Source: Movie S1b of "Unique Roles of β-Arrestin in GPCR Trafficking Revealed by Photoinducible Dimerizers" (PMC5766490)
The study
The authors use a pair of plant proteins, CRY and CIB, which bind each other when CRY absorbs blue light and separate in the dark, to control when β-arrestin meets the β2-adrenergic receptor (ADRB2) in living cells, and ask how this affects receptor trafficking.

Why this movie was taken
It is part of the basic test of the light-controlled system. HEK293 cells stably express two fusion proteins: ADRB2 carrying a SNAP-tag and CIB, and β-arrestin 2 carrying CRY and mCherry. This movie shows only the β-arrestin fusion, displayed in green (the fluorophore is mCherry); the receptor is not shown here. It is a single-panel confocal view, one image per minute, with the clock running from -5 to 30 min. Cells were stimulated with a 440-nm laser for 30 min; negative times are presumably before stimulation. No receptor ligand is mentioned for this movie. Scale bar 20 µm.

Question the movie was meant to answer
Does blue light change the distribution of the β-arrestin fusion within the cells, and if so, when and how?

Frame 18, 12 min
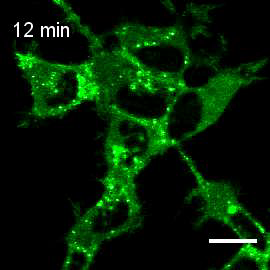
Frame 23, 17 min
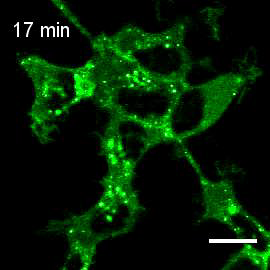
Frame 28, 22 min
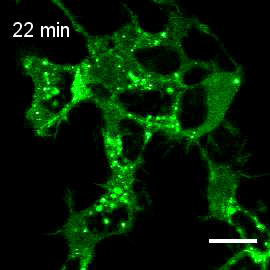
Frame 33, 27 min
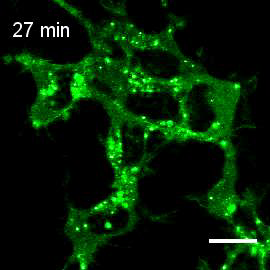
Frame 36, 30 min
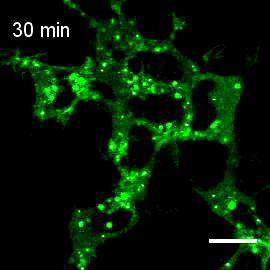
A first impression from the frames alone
Two arrestin bodies approach, touch and become one. Seen: two separate round bodies at 23 min draw closer at 24 min, touch at 25 min, and a single round body is present from 26 min to the end. The earlier notes report that both carry receptor and that the product holds roughly their combined signal. Inference: this is the clearest candidate for endosome fusion. Tight docking, or CRY oligomers cross-linking two arrestin-coated membranes, would look alike. If CRY drives it, the optogenetic tag itself would be altering endosome size.

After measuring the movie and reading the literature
Two receptor–arrestin vesicles appear to merge into one
In one cell under blue light, one pair of small bodies carrying both receptor and arrestin comes together and is replaced within a minute by a single round body that lasts to the end of the movie, which looks like ordinary vesicle fusion although fusion itself was not tested.

What is missing comes first. Fusion would need content mixing, a z-stack and an endosome marker on these bodies; the files have none. What can be shown is one clean two-to-one event, in one cell of one recording, with no clean repeat in the one independent recording opened.

The event itself is real. Over the nuclear profile of the lower cell, two bodies holding arrestin and receptor lie 6.3 µm apart at 23 min, 3.9 µm at 24 min and 2.35 µm at 25 min; from 26 to 30 min there is one. The receptor-only file shows the same. That file matters because the two-colour movie shares compressed brightness between channels.

Shape is the strongest evidence. The touching pair has an axis ratio of 1.88 in arrestin and 1.81 in receptor. One minute later it is 1.13 and 1.02, and it stays below 1.2 in all five remaining frames. Lasting side-by-side docking in the image plane would look elongated.

Brightness is weaker evidence than I first argued. The fitted product is 1.43 and 1.28 times the larger parent, but comparable rises in both channels occur in 4 of 30 other tracked bodies. The product is only about 0.8 of the sum, and the raw summed signal falls by about a fifth, with clipped cores. So the smaller body leaving focus is not excluded by brightness alone.

My reading remains ordinary endosome fusion, at about 62%. The spots need dynamin, and some internalised receptor sits with Rab5 or Rab7. Vertical docking, perhaps bridged by CRY oligomers, is the main rival; CRY2 does oligomerise and can cluster vesicles. With membrane-anchored CIB, spot number does not rise in light, but that control says nothing about stickiness between endosomes.

Nothing ties the merger to CRY. In S2, one pair goes from two spots to a dumbbell to a rounder body at 33-39 min, then elongates again. Merge counts there were close to the time-reversed ones, 24 against 17 and 5 against 4, and in the main movie 1 against 0 or 2 against 2. No fusion rate follows.

The passages and figures read in the source paper do not mention fusion or size; Figure 2 skips from 15 to 30 min and Figure 1 is a scheme. Endosomes uniting after stimulated uptake have been filmed with markers and finer timing (PMC7194439). What is left is one unmarked example in a light-controlled system. It would matter only if an oligomer-poor CRY, or isoproterenol in the dark, gave fewer mergers.

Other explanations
1. Docking with one body above the other in z, with or without CRY oligomers as bridges: about 20%. For: one confocal plane; CRY2 oligomerises in light and can cluster synaptic vesicles. Against: a round profile in both channels for 5 of 5 frames.
2. The smaller body leaves focus while the larger brightens or refocuses: about 13%. For: comparable two-channel rises in 4 of 30 other tracks, and the fall in raw summed signal. Against: it must coincide with contact; only 7 of 176 windows rise this much.
3. Coalescence of membrane-free CRY/CIB condensates: about 3%. Against: spots carry a transmembrane receptor, are lost with Dyngo4a, and their number does not rise with Myr-Venus-CIB. That control has about 2 spots per cell before light, so it shows no increase rather than no spots.
4. Compression, splice or drift artefact: about 2%. Against: present in three encoded files; no frame-difference jump at 25-26 min.
Whether CRY promotes a real fusion is a separate, untested question.

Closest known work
Nearest opened: PMC7194439, live EEA1/EGFR endosomes at about 5 s intervals, contacting, uniting and enlarging, with separate 'aggregated' endosomes. Same: two endosomes become one after stimulated endocytosis, with the same fusion-or-aggregation problem. Different: EGFR in HeLa, EEA1 marked, no arrestin or CRY. What is left as new is one unmarked example with light-paired ADRB2 and arrestin.
PMC9763335 (opened): CRY2olig clusters synaptic vesicles in light, confirmed by EM; clustering, not fusion, with an oligomer-enhanced CRY2.
PMC5601944 (opened): CRY2-CRY2 binding co-exists with CRY2-CIB1 binding; passages read mention no endosome fusion.
PMC9359993 (abstract only): kiss-and-run of Rab5 vesicles.
PMC3673817 (abstract only): EEA1 ubiquitination and giant endosomes.
Searches in checks found no paper on endosome size under light-driven arrestin-receptor pairing.

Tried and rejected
- Permissive spot linker on S1c: 555 forward, 525 reversed; isolated subset 67 and 46. Mostly noise, discarded.
- Stricter detector, main movie: threshold 80, 1 selected forward (this event) against 0 reversed; threshold 60, 2 against 2. No excess of merges over splits shown.
- S2a: 24 forward against 17 reversed (threshold 40), 5 against 4 (threshold 60). S2b forward gave 57; its reversed count was cut off in the output, so it is not used.
- S2 look-alike near (81,119): receptor axis ratio 2.03 (33 min) to 1.16 (39 min), then 1.48-1.70 at 40-41 min, with membrane close by. Ambiguous. The pair near (131,32) also ends irregular.
- Left pair, same cell: two bodies at 25 min, one visible at 26, two at 27-30. Identities across frames are not certain.
- Neighbouring-cluster dimming as a focus control: replaced by the track control, which weakened the brightness argument.
- Exact signal conservation: not decidable.

